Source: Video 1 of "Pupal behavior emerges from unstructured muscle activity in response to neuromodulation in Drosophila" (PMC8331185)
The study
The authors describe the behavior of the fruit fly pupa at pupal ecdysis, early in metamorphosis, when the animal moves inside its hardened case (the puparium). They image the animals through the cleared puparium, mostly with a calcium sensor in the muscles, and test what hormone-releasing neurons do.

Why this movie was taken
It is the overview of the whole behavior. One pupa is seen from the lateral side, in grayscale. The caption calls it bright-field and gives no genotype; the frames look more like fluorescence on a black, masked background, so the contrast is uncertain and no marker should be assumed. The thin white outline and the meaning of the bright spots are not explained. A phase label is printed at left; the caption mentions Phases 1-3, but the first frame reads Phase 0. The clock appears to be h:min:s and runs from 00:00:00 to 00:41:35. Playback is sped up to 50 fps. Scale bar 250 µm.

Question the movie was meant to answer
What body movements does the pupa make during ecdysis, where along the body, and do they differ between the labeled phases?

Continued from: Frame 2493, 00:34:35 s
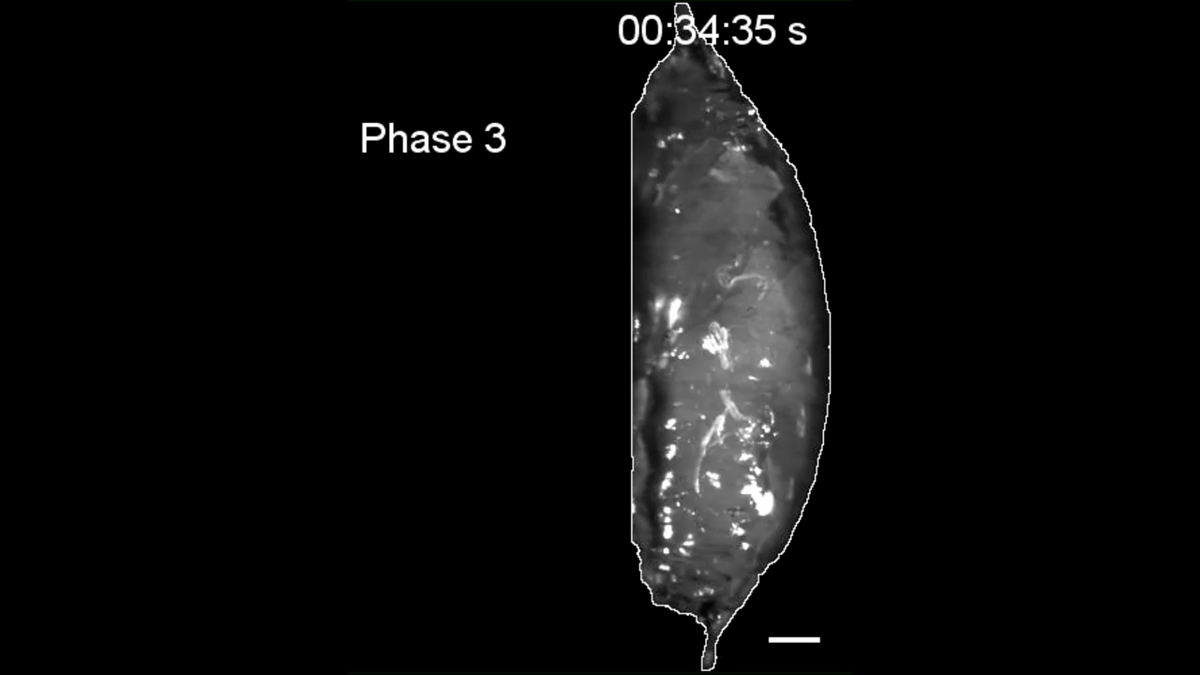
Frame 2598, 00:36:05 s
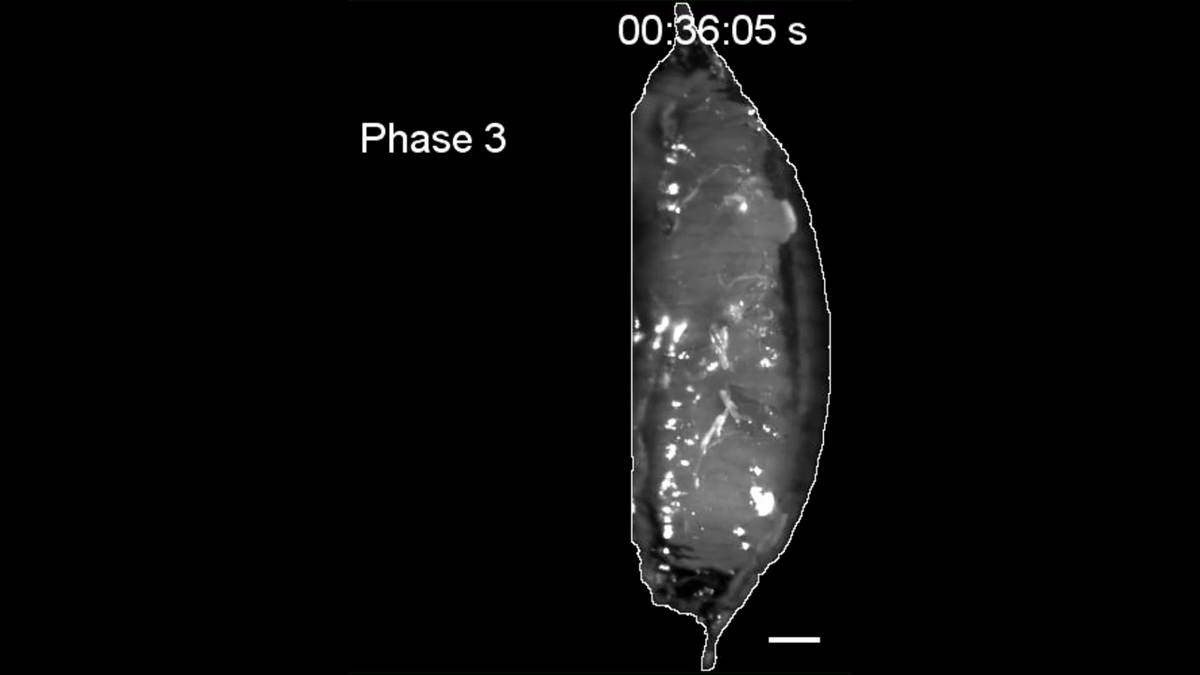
The pupa completes another headward squeeze, then refills its front end as the abdomen relaxes. At 34:50 the rear pulls in from the tail and the mid-body meets the case. Patches crowd one rear flank and by 35:05 extend headward, so contraction or cuticle folding is again lopsided. The rear is most withdrawn at 35:10, returns narrow by 35:20, swells by 35:50 and begins another withdrawal at 36:05. Meanwhile a gap opens beside the front half and lengthens tailward, probably as hemolymph flows back.

From 35:35 to 36:05 the front repeats its switch of 32:05: smooth tissue fills much of the dark tip, nearby strands shift tailward, and the angular shoulder becomes a bright-edged lobe about 0.25 mm farther tailward. Some bright spots keep fixed places and only appear or fade as the tip fills, so part of the apparent sliding is lining revealed or hidden by tissue beneath it; the lobe itself truly moves. Repetition makes this a reversible displacement of front tissue inside loose cuticle, and it does not time head eversion. No head outline is distinct.

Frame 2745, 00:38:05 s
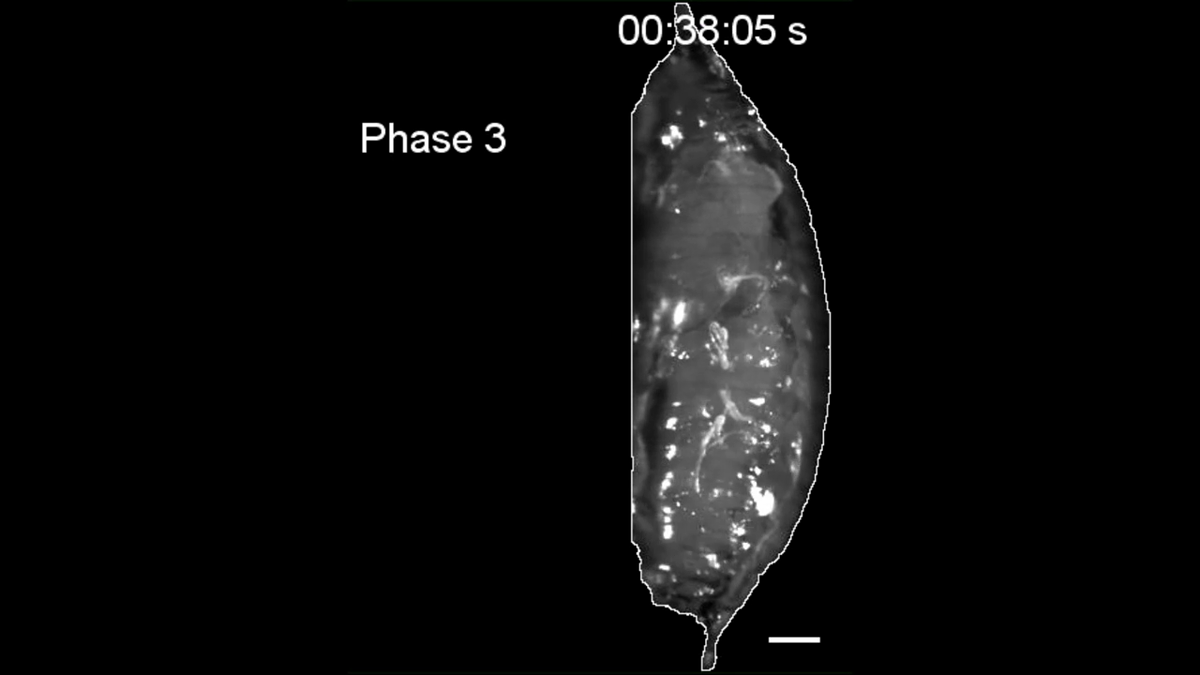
The pupa runs another full withdraw-and-refill cycle while its front end stays filled, then empties. The rear is most withdrawn at 36:30 to 36:35 as the mid-body swells toward the case, and refills to the tail by 36:45. A dark gap along one flank then moves headward, by about 0.4 mm from 36:40 to 37:00, and back tailward by 37:15, fitting a bend or roll that passes both ways. By 37:25 the rear is leaving the tail again and the mid-body fills, fading its threads. This withdrawal, at about 37:40, follows the last by roughly 65 s and is shallower.

By 38:05 the rear returns slender, with patches on both flanks beside the rear and mid-body threads together. This fits broad circumferential contraction, but also cuticle wrinkling as the body narrows away from it.

The bright-edged lobe holds its place through the withdrawal at 36:30 and the refilling after it, but from 37:20 its rim fades and the tip dims behind a bright cluster; a fainter corner reappears farther headward by 38:05. The front therefore changes only with some rear cycles, and its filling again proves reversible, which leaves the time of head eversion open.

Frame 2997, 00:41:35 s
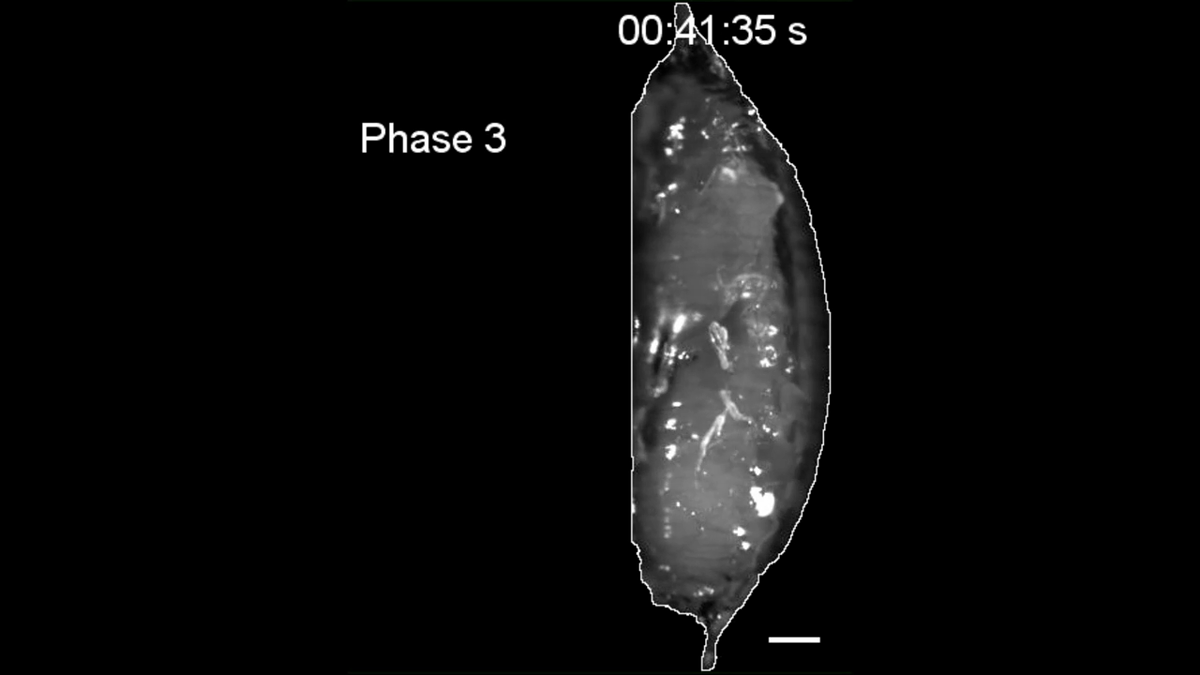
The pupa is still pumping when the movie ends, but its rear withdrawals have become shallow. The rear pulls in at about 39:05, swells by 39:50, dimming the forked thread's tail end and nearby row of spots, and narrows again by 40:25. At 41:00 it withdraws once more while the mid-body fills and cuts the side gap short; the exposed dark cavity is now less than a third of that at 30:25 or 33:40. By 41:35 the rear has refilled and the gap has reopened tailward, fitting hemolymph returning as rear muscles relax. Weaker contraction, or a tail lining that lets the body slip less, could explain the smaller excursions.

The front follows a slower cycle than the rear. Smooth tissue fills the tip and the bright-edged lobe slides tailward at about 38:40, stays through the withdrawal at 39:05, and gives way to a dark tip with strands from 40:20. The tip emptied at 34:35, 37:20 and 40:20, about every three minutes, while the rear withdrew about every 90 s. Lasting change of head shape remains unproven.

Across the movie, withdrawal and headward rolling in Phase 1 give way to faster tail-to-head squeezes in Phase 2, then to slower pumping in Phase 3 that sometimes runs tailward.

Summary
The pupa moves inside its case by contracting body-wall muscles around nearly incompressible hemolymph, so squeezing one region probably swells another. In Phase 0 its tissues mostly held their positions. Around 4:20 to 5:15, as Phase 1 began (5:00), the posterior body deformed, and by 6:45 it had withdrawn from the tail. The cavity left behind grew to about 0.16 mm² by 18:10. From 9:20 the body rolled off one side of the case again and again, 13 times from 11:10 to 21:35, and in several rolls the movement clearly began at the rear and ran headward.

At 22:10 Phase 2 began. Tail-to-head squeezes followed about every 35 to 40 s (22:35 to 22:50, 23:55 to 24:05, 24:30 to 24:55, 25:30 to 25:40, 27:10 to 27:40), the tail cavity shrank again, and at 23:20 a space opened at the anterior tip. Smooth tissue filled that tip at 24:15. Other work places head eversion 1 to 2 min after this switch (PMC4581697), so 23:20 to 24:25 is its most likely time, but no head outline was ever distinct. Threads that stayed in place as tissue moved past them are probably shed tracheal linings. Phase 3 (from 29:10) kept pumping more slowly, while the front tip filled and emptied repeatedly. Known work links this sequence to ecdysis-triggering hormone and its peptide-releasing targets, but the movie tests neither.

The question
The movie answers in good part. The movements differ between phases. Phase 0 shows little movement. Phase 1 combines posterior withdrawal with one-sided, headward rolls about every 52 s. Phase 2 brings faster headward squeezes that rebound (24:30 to 25:15, 25:30 to 26:05) and a lasting change at the front. Phase 3 slows to a rear withdrawal about every 80 s, and twice a gap spreads tailward along one flank before the deepest withdrawals (29:50 to 30:25, 33:05 to 33:40). The Phase 2 to 3 label marks no sharp break, as in earlier descriptions of a mixed transition (PMC5720592). A bright-edged lobe beside the anterior body appears in both Phase 2 (24:15, 26:15, 28:20) and Phase 3 (32:05, 36:00, 39:00).

Wave direction is inferred from swelling, gaps, threads and patches. One side view hides left-right alternation, five-second sampling limits fast events, and muscle activity is not reported. In this study's muscle-calcium movies, muscles light up as bars; the irregular patches here look more like light scattered by folded cuticle.

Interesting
1. The rhythm quickens and then slows with phase: about 52 s per roll in Phase 1, 37 s per rear cycle in Phase 2 and 79 s in Phase 3. The order matches freed pupae, at 59, 46 and, early after ecdysis, 76 s (PMC8716061). Phase-specific neuromodulation could retune one pattern generator, or load could change. Confidence is moderate, from one animal. Faster side and dorsal imaging in many pupae, with and without CCAP-neuron suppression, would test this.

2. The front switches between a filled and an empty tip on a slower cycle than the rear. In Phase 3 the tip empties at 34:35, 37:20 and 40:20, about every three minutes, while about two rear withdrawals occur per cycle. The lobe jumps about 0.25 mm tailward as the tip fills (32:05, 36:00). Alternating swings and stretch-compressions could drive this. Confidence is moderate for the timing, low for the cause. Labeling head epidermis and old cuticle separately would distinguish everted head from sloshing tissue.

3. Movement may reverse direction in Phase 3: flank gaps spread tailward about 0.5 mm before the withdrawals at 30:25 and 33:40, although another gap moved headward first (36:40 to 37:00). Known stretch-compressions run from front to rear (PMC5720592). Confidence is low to moderate, with two cases. Muscle calcium imaging of both flanks would show the order of contraction.

